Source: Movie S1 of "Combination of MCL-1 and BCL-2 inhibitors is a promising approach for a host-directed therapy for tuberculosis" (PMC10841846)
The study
The authors test drugs that inhibit the host proteins MCL-1 and BCL-2 in human and mouse macrophages and in a culture model made from human blood cells, all infected with Mycobacterium tuberculosis (M.tb).

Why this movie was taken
It is part of the basic description of the blood-cell culture model. Peripheral blood mononuclear cells (PBMCs) from people with latent TB infection were infected with M.tb at a multiplicity of infection of 1 and kept at 37 °C with 5% CO2. No inhibitor treatment is mentioned for this movie. Single panel, bright field, 4x objective, grey scale, with no fluorescent marker, so bacteria are not separately labelled. One image every 6 h, from 0 to 138 h; the time in hours is printed at upper right. Scale bar at lower right 100 µm.

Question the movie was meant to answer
How do the arrangement and appearance of the PBMCs in the dish behave over nearly six days after infection?

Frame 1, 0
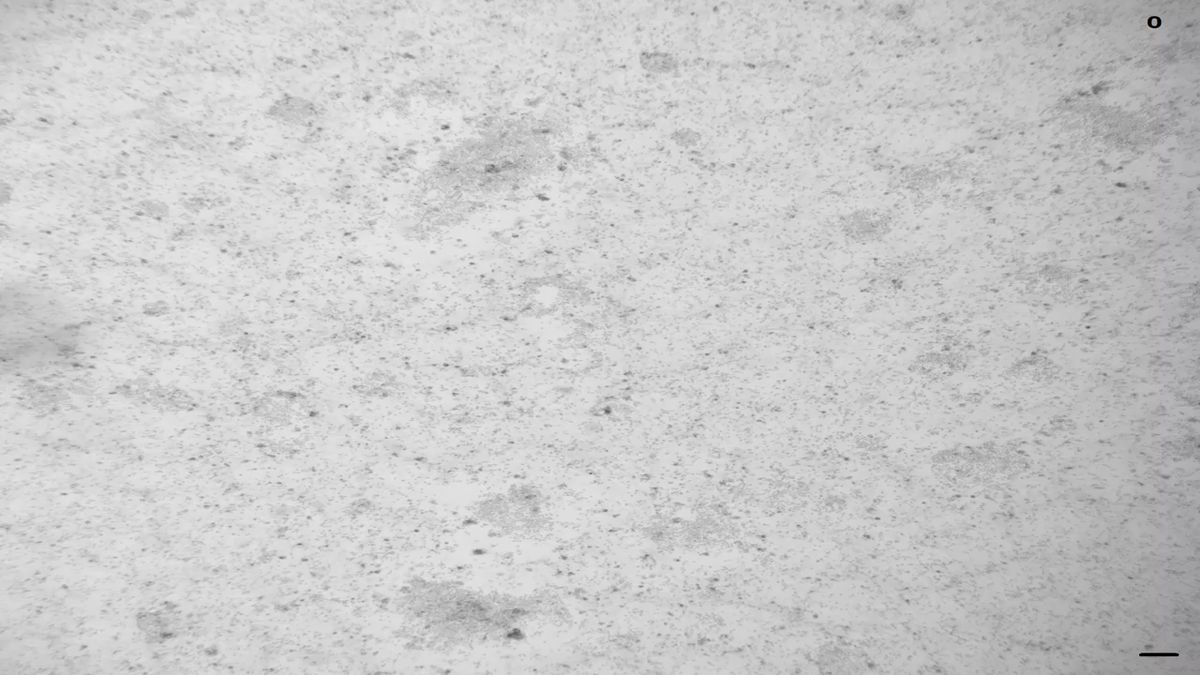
Peripheral blood mononuclear cells are a mixture of T cells, B cells, NK cells and a minority of monocytes, here plated together so that they can respond collectively to M.tb. In such cultures monocytes normally adhere, phagocytose bacteria and mature into macrophages. They present antigen to T cells, which in latently infected donors include M.tb-specific memory cells. Cytokines such as IFN-γ and TNF, chemokines and adhesion molecules can then draw the cells into granuloma-like aggregates. The movie tests whether the population reorganises this way over six days. Bacteria and cell types cannot be told apart here, so infection rests on the protocol and on this file being the infected member of the pair.

At clock 0 the population is mostly dispersed: small single cells or tiny groups form a thin lawn across the dish. Their shared elongation is probably blur or image stretching rather than polarisation, since freshly plated lymphocytes are round. The lawn is already uneven, with pale, loose-edged patches from about 100 to 400 µm across and a few small dark clumps. The patches look like thin sheets of touching cells rather than compact mounds. The uninfected companion dish starts with the same kind of patches, so they probably reflect settling and early adhesion during plating. They are a baseline, not evidence of granuloma formation.

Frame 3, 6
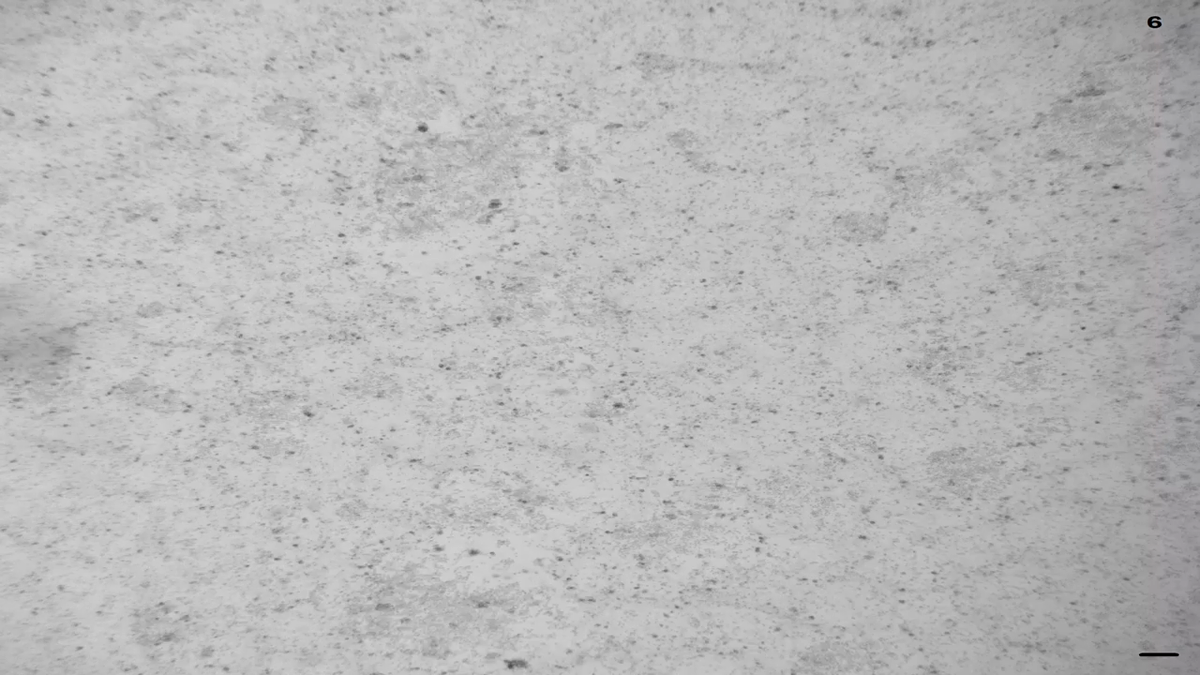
The cells are redistributing rather than gathering: in the first 6 h the loose sheets present at plating partly come apart. The largest sheet loses its outline and breaks into a fainter, mottled area, the one near the lower edge thins and spreads, and another just above it can hardly be made out. Cells now also occupy a bare gap near the centre. The dimmer image lowers contrast, but would not fill gaps or reshape sheets.

This supports reading the sheets as weakly held, settled cells. Lymphocytes are known to crawl several micrometres per minute, so their motility could disperse a sheet well within 6 h; medium movement could do the same, and the interval is too long to separate them.

A few dark clumps stand out as compact bodies, including two by the dissolving sheet. They are probably small, tightly adherent cell clusters, possibly lymphocytes around monocytes, but clumps existed at the start. Granuloma-like aggregation is not yet evident.

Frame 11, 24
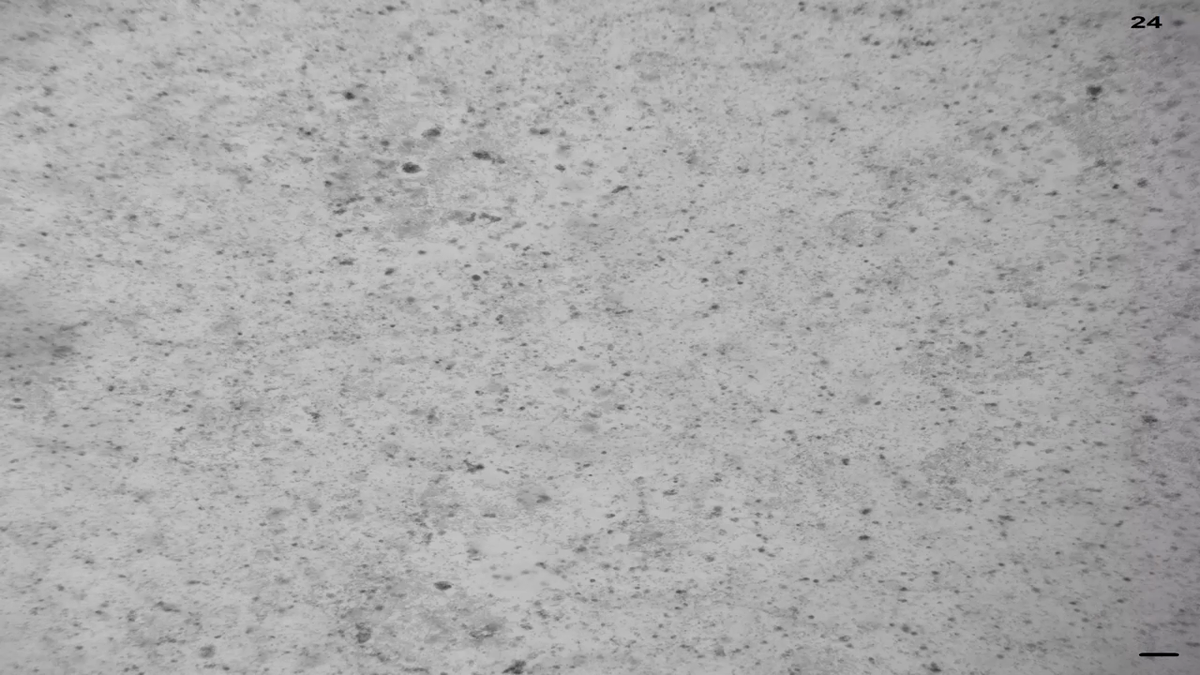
The cells are now starting to gather locally: over these 18 h the loose sheets give way to small, compact clusters. The largest sheet is still recognisable at 12 h, with dark bodies along its margin. By 18 h it is peppered with them, and by 24 h several clumps, the largest there roughly 40 µm across, stand in a thinned remnant. The sheet near the lower edge follows a similar course, and a diffuse group near the upper right edge tightens into one dark body. Sheet loss at 6 h was therefore only partial, and the sheets may feed the clusters.

One clump, if tracked correctly, shifts about 230 µm between 12 and 24 h while a nearby small body stays put, which argues against stage drift. Crawling cells may be pulling it, though a loosely attached clump could also be carried by medium.

Integrin-mediated adhesion and chemokines from activated monocytes probably drive the compaction. In the uninfected companion dish the patches simply spread out by 24 h and almost no compact dark bodies appear. In another study PBMCs aggregated by 24 h with M.tb but not without bacteria (PMC4437284). The clustering is therefore probably a response to infection, although one dish cannot prove it and these clumps are still small.

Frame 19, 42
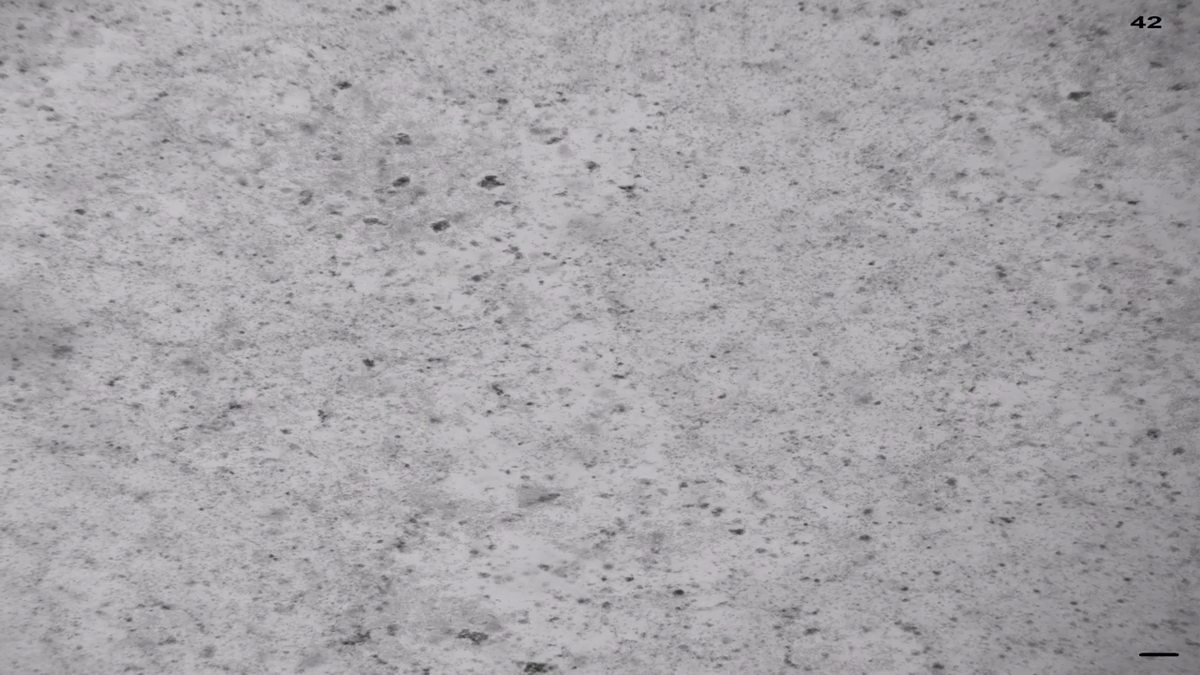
The aggregates are now consolidating locally, but they remain separate, and they differ in how firmly they hold the dish. In the largest sheet, a short chain of small bodies at 24 h gives way by 36 h to one compact clump, which persists at 42 h. This fits fusion of neighbouring clusters, though 6 h sampling hides the contacts. It joins two other clumps, each about 40–60 µm wide and lobed in outline, as expected of bound groups of cells. These three shift by tens of micrometres, one apparently out and back, which suggests local crawling and pulling rather than a steady chemokine-directed approach.

The lower sheet behaves differently. A clump there disappears by 30 h, so some are transient, but a ragged body about 75 µm wide gathers by 36 h and keeps its place at 42 h, and another of similar size sits at the field edge. Cells there have probably gathered around a firmer attachment. A much smaller compact body nearby, about 20–30 µm wide, also does not move.

A hazy cell layer still surrounds the upper clumps, so the sheet has not simply been converted into them. Most cells remain dispersed. Activated T cells and maturing monocytes may be strengthening adhesion through LFA-1 and ICAM-1, but neither cell identity nor infection is visible.

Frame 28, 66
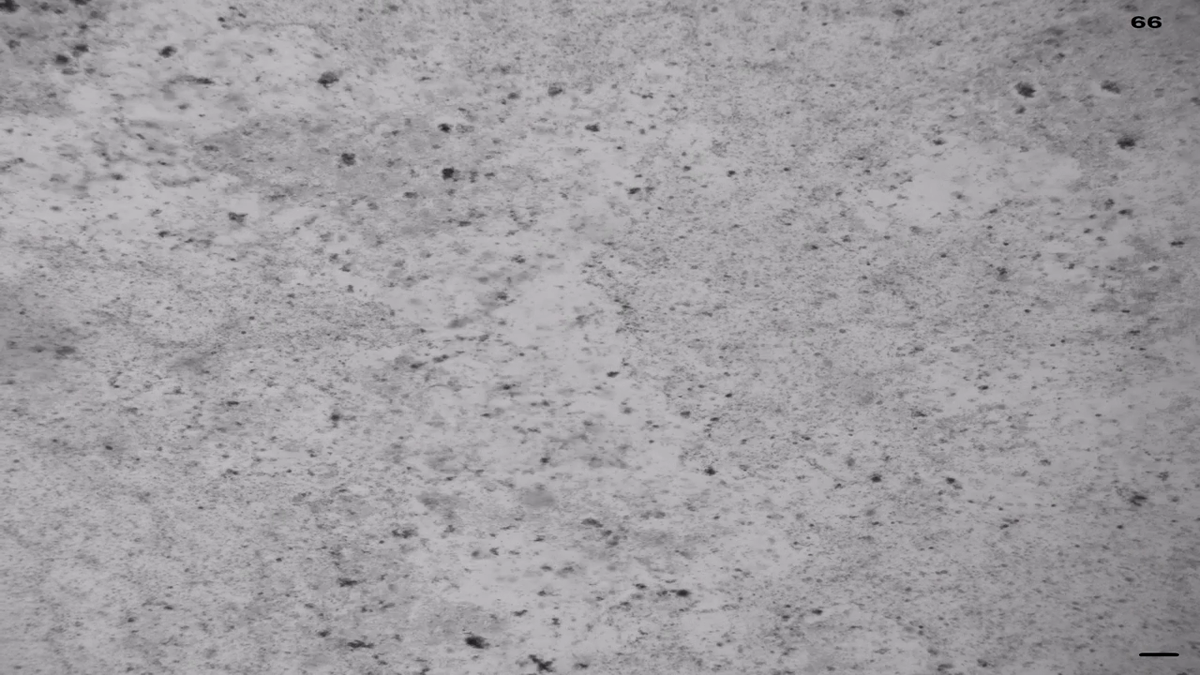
The aggregates keep forming, but many are not yet stable, and the surrounding cell layer is becoming patchier. Beside the largest sheet, one lobed clump grows from about 60 to 80 µm by 54 h, probably by capturing cells or merging with neighbours. By 60 h no body of that size remains there, and an elongated neighbour has also gone. Smaller bodies lie nearby, but 6 h sampling cannot separate break-up from displacement. In this sheet, then, the consolidation noted at 42 h did not last.

Across the dish it did continue: clumps wider than about 40 µm rise from roughly 9 to 17, with new ones toward the upper corners by 66 h. The clump in the lower sheet tightens roughly in place, suggesting firmer attachment. The small stationary body to its right thickens steadily on the same spot, to about 50 µm, and another begins the same way further up and right from 54 h. Fixed sites can therefore gain material without visibly moving. Cells have thinned from the centre and upper right, leaving clearer gaps beside a persistent upper sheet.

Crawling and adhesion could produce this local gathering, but the abrupt upper-left change between 54 and 60 h could also reflect medium movement; stationary bodies lower down argue against stage drift. Cell loss remains possible, but death cannot be read here.

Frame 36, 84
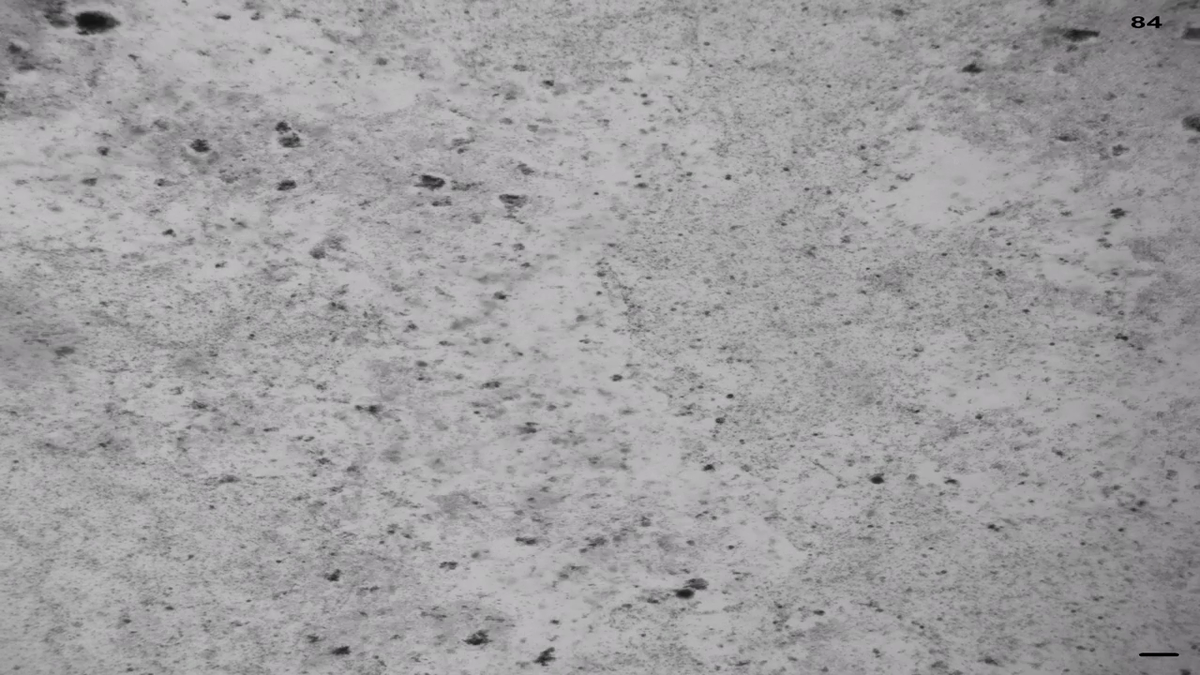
The aggregates are now multiplying and thickening together: clumps wider than about 40 µm rise from roughly 17 to 26 between 66 and 84 h. Coalescence probably contributes in places. In the upper left corner, a group of small bodies at 66 h gives way to a few larger ones at 72 h and one dense body at 78 h. By 84 h it is roughly 120 µm long, the largest so far. A neighbour visible at 78 h has gone, possibly absorbed, although a fainter body of similar width now lies on the other side. Merging alone would lower the number of clumps, so new ones must also be forming from the lawn or arriving from outside the field.

Near the lower edge, the stationary compact clump slowly gains area in place between 66 and 78 h, before any other clump touches it. Another, about 150 µm away at 78 h, then disappears, and by 84 h a second, looser body abuts the stationary one. This fits a mobile cluster reaching a firmly attached one, but a single image cannot show that it has bound.

The largest sheet still reshuffles: its biggest clump at 78 h trails loose small bodies, and by 84 h separate clumps occupy that region. Adhesion there is probably weaker than the forces moving the cells.

Growing clusters offer more adhesive surface and probably more local chemokine, favouring further capture. The fine lawn largely persists, so most cells remain unrecruited. Culture drift could still deliver the clumps.

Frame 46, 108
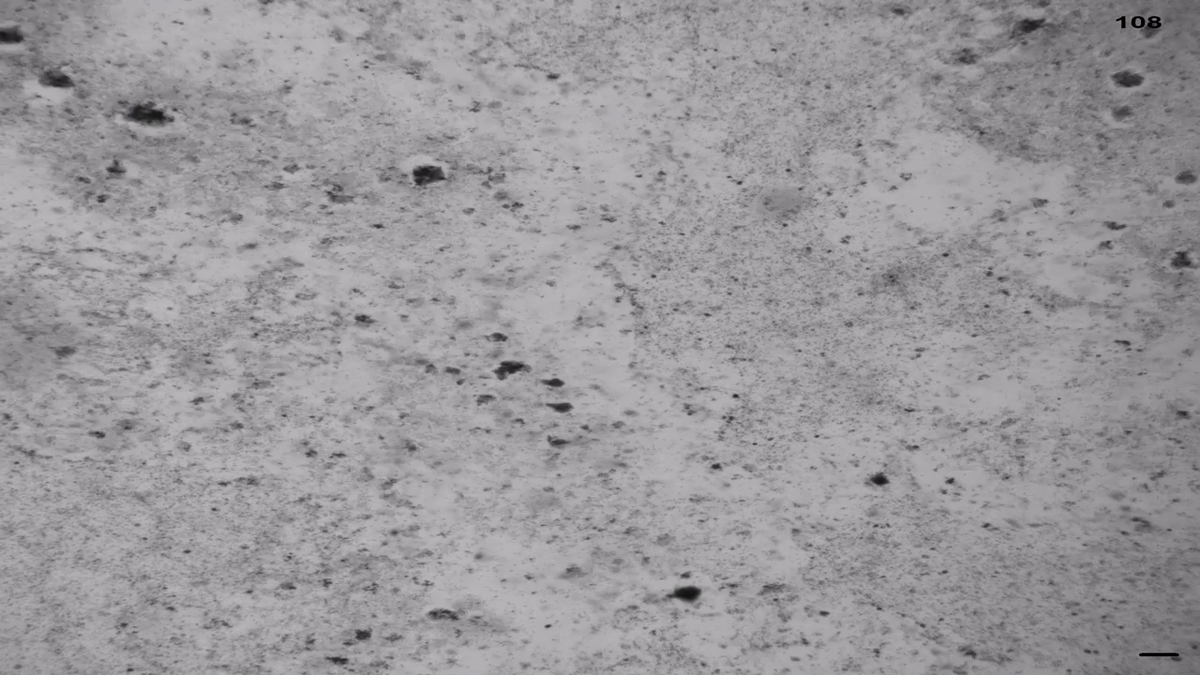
The cells are now feeding thicker aggregates, and those that hold the dish separate from those that do not. Near the lower edge, the contact seen at 84 h does not last: by 90 h the looser neighbour stands clear of the stationary clump. Yet that clump goes on growing on the same spot, to a dense body about 90 µm wide by 108 h, with roughly twice the area it had at 90 h. Steady capture of single cells fits this better than docking of whole clusters, but cell division or bacterial growth inside could also add bulk. The clump to its upper right likewise grows without moving, to about 60 µm, again arguing against stage drift.

Attachment can also fail. The clump in the lower sheet, in place since about 36 h, and a branched one at the field edge beside it are both gone at 90 h. Losing neighbours within one interval suggests a local detachment or medium movement rather than slow dissolution.

In the upper left, several separate bodies at 102 h give way by 108 h to one lobed aggregate about 130 µm long and fewer neighbours. The total area of clumps there falls by about a third, so some have probably left the field, and merging is not shown. A new group also collects near the centre from 96 h. Right of the centre, a smooth hazy patch appears in the dense lawn by 96–102 h, perhaps cells lifted above the focal plane.

Clumps wider than 40 µm now number about 30, no fewer than at 84 h. The surrounding lawn persists, so recruitment remains partial.

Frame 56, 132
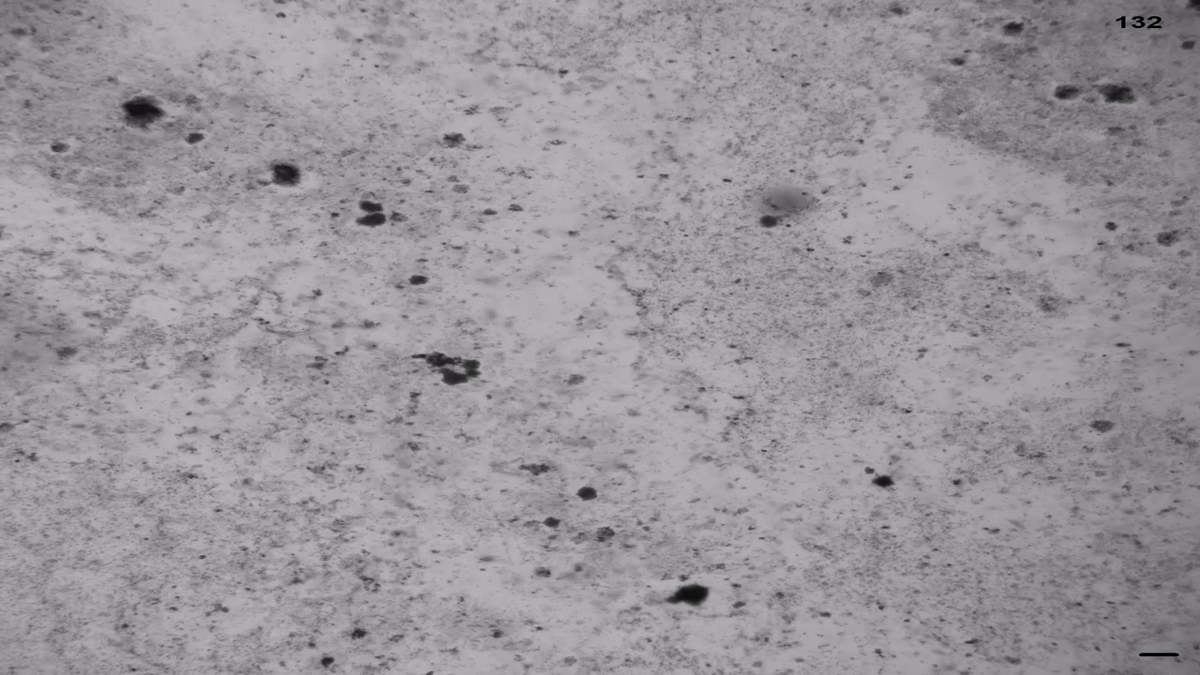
The aggregates are now assembling into larger composites, clearest near the centre. The loose group of bodies seen there at 108 h draws together at 114 h, becomes a packed cluster of several lobes by 120 h, about 150 µm long, and still holds at 132 h, now drawn out to about 180 µm and shifted about 65 µm. The lobes remain distinct, so preformed clusters have probably stuck together through surface adhesion without yet remodelling into one mass. To its upper left, two bodies separated by a narrow gap at 126 h give way to a touching pair by 132 h. If they are the same two, they also travelled over 150 µm together, so the contact may be loose.

The stationary clump near the lower edge builds up by a different route. It gains about two thirds in area between 108 and 132 h, reaching about 115 µm wide, with no sizeable cluster seen joining it. The one to its upper right has stopped growing, so firm attachment alone does not ensure growth. Right of the centre, the hazy patch darkens in place, and from 120 h a dense clump grows beside it to about 50 µm. Cells are probably piling up there, although a bubble or other body out of focus could explain the haze.

The upper-left clumps change position every 6 h. If the two largest are matched by size, they move in the same direction between 120 and 126 h and together again to 132 h, as expected if medium or a shared, sliding cell layer carries them.

The lawn remains, so recruitment is still partial, and granuloma identity is unproven without cell or bacterial markers.

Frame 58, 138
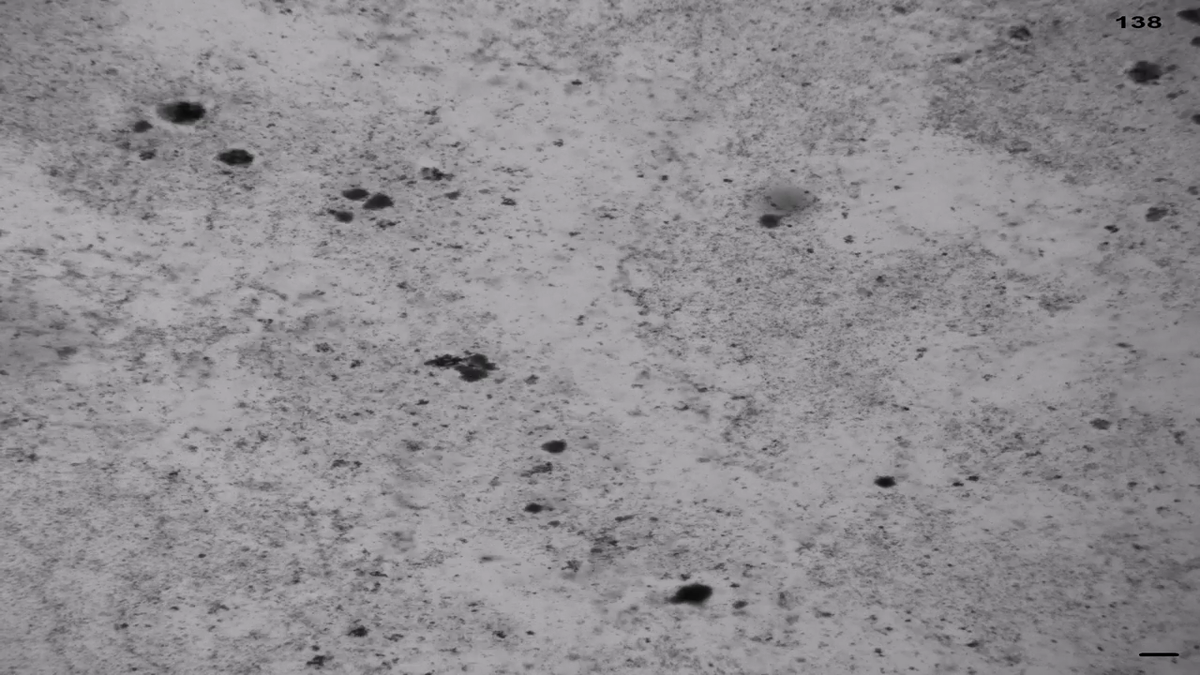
The aggregates are still rearranging at the end of the movie, so the culture has become clustered without settling into a fixed structure. The composite near the centre keeps its lobes and nearly its size, about 180–190 µm long, while shifting about 40 µm as a unit, so its internal adhesion appears stronger than its hold on the dish. The stationary clump near the lower edge and the one to its upper right stay put. A small neighbour of the latter has gone, but the clump itself is no larger, so the neighbour may simply have moved away. The dense clump beside the hazy patch, right of the centre, has also held its place and is about 60 µm wide.

Up and left of the composite, the pair that touched at 132 h has turned but remains in near contact, with a third body beside it, as expected of weakly joined clusters. In the upper right, two clumps give way to one lobed body about 90 µm across; its area is less than theirs combined, so one may have left or moved rather than merged.

If the upper-left clumps are matched correctly, they moved toward each other, which is hard to explain by uniform flow. The lawn persists. The uninfected companion dish at the same time shows only small scattered bodies, none wider than about 40 µm, which makes an M.tb-dependent response likely, though one dish of each, without markers, does not prove it.

